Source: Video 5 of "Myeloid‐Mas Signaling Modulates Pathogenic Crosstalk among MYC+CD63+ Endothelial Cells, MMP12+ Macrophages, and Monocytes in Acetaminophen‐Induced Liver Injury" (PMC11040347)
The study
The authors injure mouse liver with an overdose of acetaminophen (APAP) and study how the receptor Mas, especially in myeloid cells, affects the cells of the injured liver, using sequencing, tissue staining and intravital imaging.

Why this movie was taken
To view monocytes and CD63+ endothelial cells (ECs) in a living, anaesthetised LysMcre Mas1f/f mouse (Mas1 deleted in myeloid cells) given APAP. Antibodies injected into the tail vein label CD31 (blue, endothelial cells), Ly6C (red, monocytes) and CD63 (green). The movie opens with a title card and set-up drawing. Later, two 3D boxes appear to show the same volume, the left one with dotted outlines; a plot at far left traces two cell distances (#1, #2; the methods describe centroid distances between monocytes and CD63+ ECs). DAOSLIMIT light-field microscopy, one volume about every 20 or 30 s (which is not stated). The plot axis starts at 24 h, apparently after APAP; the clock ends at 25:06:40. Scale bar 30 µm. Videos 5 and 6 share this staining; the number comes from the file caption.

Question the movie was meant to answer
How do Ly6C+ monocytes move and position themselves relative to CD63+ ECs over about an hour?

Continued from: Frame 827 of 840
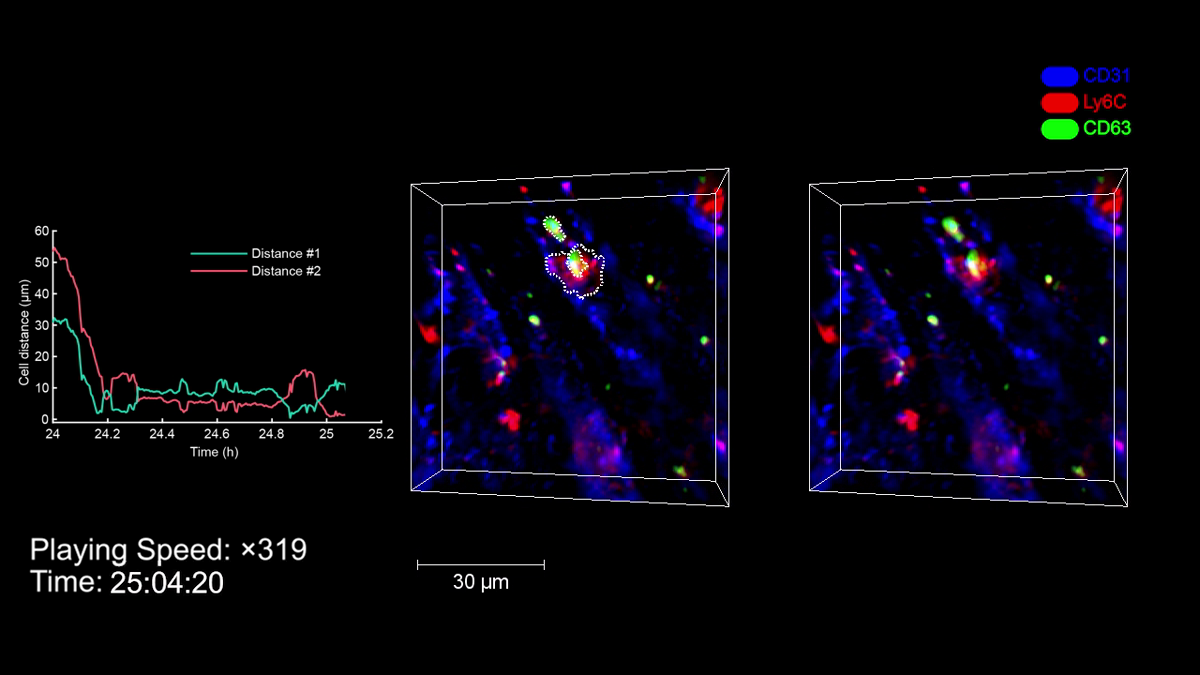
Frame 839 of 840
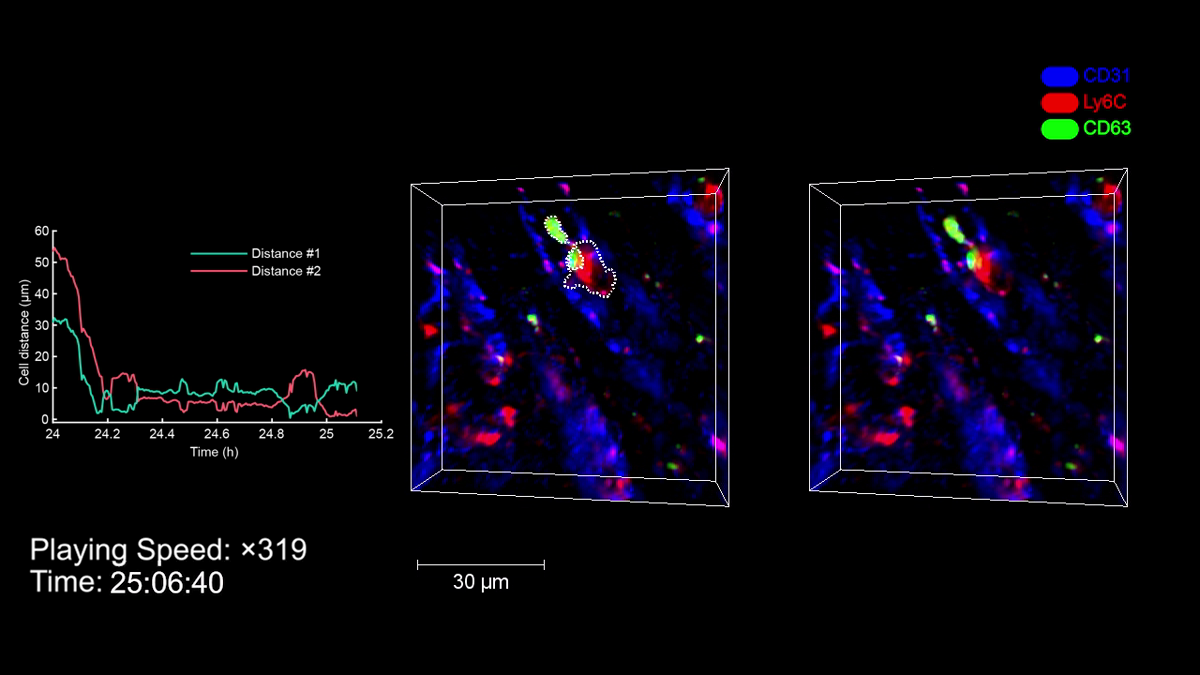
The Ly6C+ monocyte unwraps from around the second CD63+ cell and gathers along one flank while keeping contact. At 25:04:20 its Ly6C surrounds that cell; from about 25:05:20 most lies as a compact body to one side, with a dim tail extending away by the end. The distance to this cell rises to nearly 3 µm, then drops back to about 1 µm at the last time point, while the other varies between about 9 and 12 µm. An adherent monocyte retracting and re-extending protrusions would do this. The CD63+ body keeps its place, with CD31 and less Ly6C over it, which supports separate cells and weakens my engulfment suggestion.

Further Ly6C+ bodies appear in the neighbouring sinusoid from 25:05:00 and rearrange by 25:06:40, perhaps monocytes arriving or crawling; CD31 detail also changes in the last step, so a depth shift contributes.

Overall, this one monocyte approaches within about ten minutes, then lingers and shuttles beside CD63+ cells for nearly an hour. Without a Mas-sufficient comparison, Mas's role remains open.

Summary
In mouse liver about a day after acetaminophen overdose, Ly6C+ cells, taken to be monocytes, are spread unevenly along CD31+ sinusoids. In other studies, CCR2 brings such monocytes into the injured liver (PMC5451509), and adhesion to endothelium slows them. One outlined Ly6C+ monocyte was followed beside two CD63+ cells, taken to be endothelial. Its front piece ran about 12 µm along the sinusoid in the first three minutes, while the vessels barely moved. By about 24:10 the monocyte was within a few micrometres of the nearer cell, and by 24:11:40 it touched both. It settled by the first until about 24:17, then moved nearer the second at 24:19:20 and mostly straddled the pair for roughly half an hour. Between 24:52:40 and 24:57 it stretched past the first cell, and by 25:00:20 it spanned both again. At 25:06:40 it lay along one flank of the second. Renewable adhesion with local crawling would explain this. Tissue drift contributed much of the approach after 24:03, and depth shifts and a changing outline sharpened some jumps. Elsewhere, Ly6C+ cells rearranged locally, and some may have arrived from blood.

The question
Partly answered. One Ly6C+ monocyte approaches two CD63+ cells within about ten minutes (frames 465-607), then stays within roughly 16 µm of both for nearly an hour, switching its closer partner (frames 607-839). It lingers and shuttles locally. Patrolling, by contrast, is described for Ly6C-negative monocytes, at about 12 µm per minute in small vessels (PMC5742122). The opening run of its front piece (frames 527-545) and the late excursion (frames 767-815) are the best evidence for its own movement, because the surroundings shift much less; between 24:03 and 24:17, tissue drift contributes more. One monocyte in a chosen region cannot describe the population. CD63 does not prove endothelial identity, nor Ly6C a monocyte: in the same study's Videos 3 and 4, many Ly6C+ bodies in this genotype also carry Ly6G, the neutrophil marker. Mas's role stays open. In Video 3 a Mas1f/f field holds about 2-4 counted monocytes against about 4-10 without myeloid Mas, but CD63 was not stained. In Video 7 a tdTomato+ cell in a LysMcre reporter mouse, presumably with Mas intact, also draws from about 15 to 5 µm from a CD63+ cell, so approach alone is probably not caused by Mas loss.

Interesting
1. The two CD63+ bodies close from about 23 to 9 µm. Tissue deformation could do this, but compact CD63+ bodies might instead be mobile leukocytes or platelet clumps. Confidence: high for the closing, low for its cause. Test: image an endothelial reporter with platelet and Kupffer cell markers, using fixed landmarks to correct for drift.

2. At the start, the ring-like Ly6C body and the neighbouring sinusoid's beads lack clear CD63 partners. Monocytes may therefore be held without CD63, although many CD31-overlapping beads could be Ly6C+ endothelium, and some Ly6C+ bodies could be neutrophils. Confidence: moderate. Test: use a monocyte reporter with Ly6G, map contacts against randomised positions, and block CD63, P-selectin or integrins.

3. Ly6C surrounds the second CD63+ cell near 25:04:20, then gathers on one flank while CD63 stays in place. This could be probing, or attempted engulfment followed by release. Confidence: low, because depth blur could mimic wrapping. Test: combine faster, higher-resolution imaging of membrane reporters with a pH-sensitive cargo label.

